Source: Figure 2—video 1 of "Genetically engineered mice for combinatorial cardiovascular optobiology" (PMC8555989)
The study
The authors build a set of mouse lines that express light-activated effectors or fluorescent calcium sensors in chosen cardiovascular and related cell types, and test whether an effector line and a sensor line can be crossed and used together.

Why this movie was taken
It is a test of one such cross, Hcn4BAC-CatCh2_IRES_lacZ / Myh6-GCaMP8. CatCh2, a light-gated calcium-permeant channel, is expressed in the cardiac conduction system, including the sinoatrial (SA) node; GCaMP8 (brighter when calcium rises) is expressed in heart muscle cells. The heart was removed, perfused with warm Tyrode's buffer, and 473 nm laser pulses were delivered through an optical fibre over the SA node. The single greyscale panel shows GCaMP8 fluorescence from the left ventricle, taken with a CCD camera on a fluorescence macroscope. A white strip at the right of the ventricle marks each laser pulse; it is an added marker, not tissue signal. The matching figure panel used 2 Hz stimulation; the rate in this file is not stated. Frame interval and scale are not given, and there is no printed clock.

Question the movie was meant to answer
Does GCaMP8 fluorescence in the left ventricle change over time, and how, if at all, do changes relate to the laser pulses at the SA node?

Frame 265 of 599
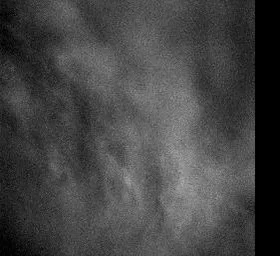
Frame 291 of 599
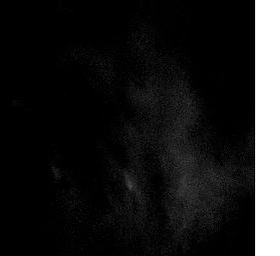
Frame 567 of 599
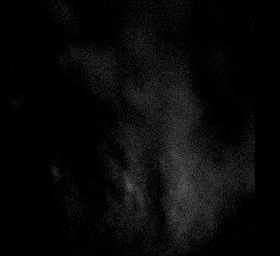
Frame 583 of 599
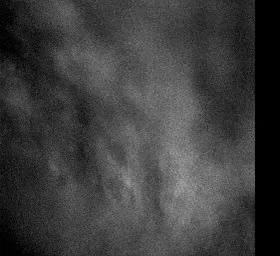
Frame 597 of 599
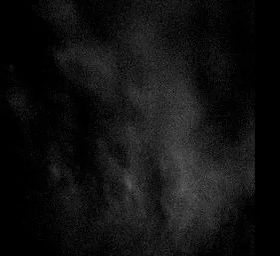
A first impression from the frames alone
One early beat is followed by a fully compensating long interval and immediate return to the paced phase. Seen in frames: the peaks near 383, 441 and 511 give intervals of about 58 and 70 frames, which sum to two 64-frame cycles, while the pulses stay regular. Beat 7 lags the regular train by about 30 frames, but beat 8 is back at about 36. At the start, a lag of similar size took about three beats to correct. Established knowledge: a premature ventricular beat that does not reset the node is often followed by a compensatory pause. Inference: the one-beat recovery suggests that the node's phase was not disturbed and that the fault lay downstream, as an ectopic beat or one quick AV passage. Full compensation cannot tell light-paced rhythm from an undisturbed intrinsic one. Conduction-system CatCh2 activated by scattered light is a speculative third route.

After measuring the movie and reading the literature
One early heartbeat, then a light-timed catch-up
In one recording of a mouse heart paced by light twice a second, one of nine beats came about 50 ms early, and the next beat came back in step with the light and was about 9% brighter; this is how a paced heart ordinarily behaves after an early beat, and it does not show where that beat arose.

Which chamber the early beat came from cannot be settled here: there is no atrial signal, ECG or laser-off stretch. What can be seen is one event, in one of nine beats of one heart.

That event is real. Taking 2 Hz, beat 7 comes 448 ms after beat 6, and beat 8 comes 551 ms later, so the pair fills two pacing cycles. On every pulse line that fits the markers, beat 7 is 50-52 ms early and beat 8 is within 2.4 ms of its settled neighbours; sampling error is about 5.5 ms. The camera sequence is unbroken, and the tissue brightens at all nine pulses.

Beat 8 is about 9% brighter than the bleaching trend predicts, in 16 of 16 tiles, without movement. A larger calcium transient after an early beat and pause is ordinary post-extrasystolic potentiation. Beat 7 is not clearly smaller overall, although its brightness is uneven across tiles.

The reader took full compensation and quick recovery to mean that the fault lay downstream of the node. The first half does not follow. A laser clock cannot be reset by the heart, so an early beat of any origin gives a two-cycle sum if the next pulse captures. Even late atrial beats do so in unpaced mouse hearts. The second half has some force: the opening lag took about three beats to close, beat 7's only one. But the cause of the opening drift is unknown.

The upstroke pattern in beat 7 matches the other beats. The injected-delay control shows that only a change near 10 ms would be clear. This disfavours a markedly new ventricular wave but not a fusion or Purkinje beat. I lean to a supraventricular or ordinary-route beat at about 50%, against about 25% ventricular.

Five of nine beats settle within about 8 ms of one lag, and the rhythm returns there, which supports light pacing.

The paper does not discuss this event. Figure 2H, apparently another stretch of the same field, shows about four early beats in ten, and one long interval with return to phase (by eye). Four short intervals across both records lie near 0.42-0.45 s, which suggests, without proving, an intermittent source faster than 2 Hz. Imaging light acting on CatCh2 is a possible but untested driver; off-target ventricular light did not pace.

The finding is real and ordinary in kind: a caution that a record shown as paced contains beats the light did not time.

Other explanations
1. Ventricular ectopic, fusion or Purkinje beat (about 25%). For: one-beat recovery; altered tile brightness in beat 7; fixed coupling possible. Against: unchanged upstroke pattern, but only changes near 10 ms would be clear. Missing test: QRS.
2. One short AV delay with normal atrial timing (about 12%). For: lag drops and returns; in vivo PR read by eye as about 52 ms native and about 87 ms light-paced (Figure 2G) gives about 35 ms. Against: 50 ms needed. Missing test: PR.
3. Direct light capture through CatCh2 at AV junction or Purkinje cells, by scattered laser or 472/30-nm imaging light (about 8%). For: LacZ reporter there; tissue brightens in 9 of 9 pulses; imaging light is blue. Against: 1 early beat in 9 pulses; off-target LV light did not pace; 169-ms lag is long. Missing test: fibre position, dimmed imaging light.
4. Undisturbed intrinsic rhythm without light pacing (about 3%). For: 2-cycle compensation alone cannot exclude it, and there is no laser-off stretch. Against: lag converges, 5 of 9 beats settle within about 8 ms, and Figure 2H drifts and returns to pulse phase.
5. Artefact (under 2%). Against: unbroken frame grid, tissue brightening at pulses, threshold independence, small shifts, and 50 ms against about 5.5 ms timing error.

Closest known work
Nearest: PMC7641277 (opened in passages). Methods: late premature atrial stimuli in mice give a fully compensatory pause because they do not penetrate and reset the SA node. Same: early interval plus return interval equals two cycles. Differs: electrical extrastimuli on intrinsic rhythm. 
PMC13526725 (opened in passages): computational post-extrasystolic potentiation via calcium. Same: stronger beat after early beat and pause. Differs: canine-calibrated model.
PMC6698704 (opened in passages): light-paced mouse SA-node preparation with calcium mapping; 7 of 7 paced, leading site moved in 4 of 7. Differs: Pnmt cells/ChR2, no isolated early beat in the passages read.
PMC8555989 Figure 2H (source): similar event plotted without comment.
PMC13232562, PMC10847904: search hits only, not opened.
Left as new: only the occurrence, 1 event, in an Hcn4-CatCh2/Myh6-GCaMP8 heart, with a calcium readout of the next beat.

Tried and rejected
Rejected: dropped or spliced frames; threshold and ROI effects; pulse-line choice and sampling error (50-52 ms early on all fitting lines, error about 5.5 ms); motion behind beat 8; sampling phase behind beat 8; interval alone behind beat 8 (beat 2 after 534 ms is on trend). 
Narrowed: my first '218-223 ms' lock is now within about 8 ms. 
Not excluded: small changes of wave direction, slow upstroke below 23-ms sampling. 
Went against my reading: one-beat recovery; altered tile brightness in beat 7. One leave-one-out trend misfit, -2.7 for beat 9 under a quadratic, is an extrapolation but makes the trend less firm than its SD suggests; beat 8's +8 remains about 3 times larger.
Other movies give no control. Searches found no match, titles and abstracts only.

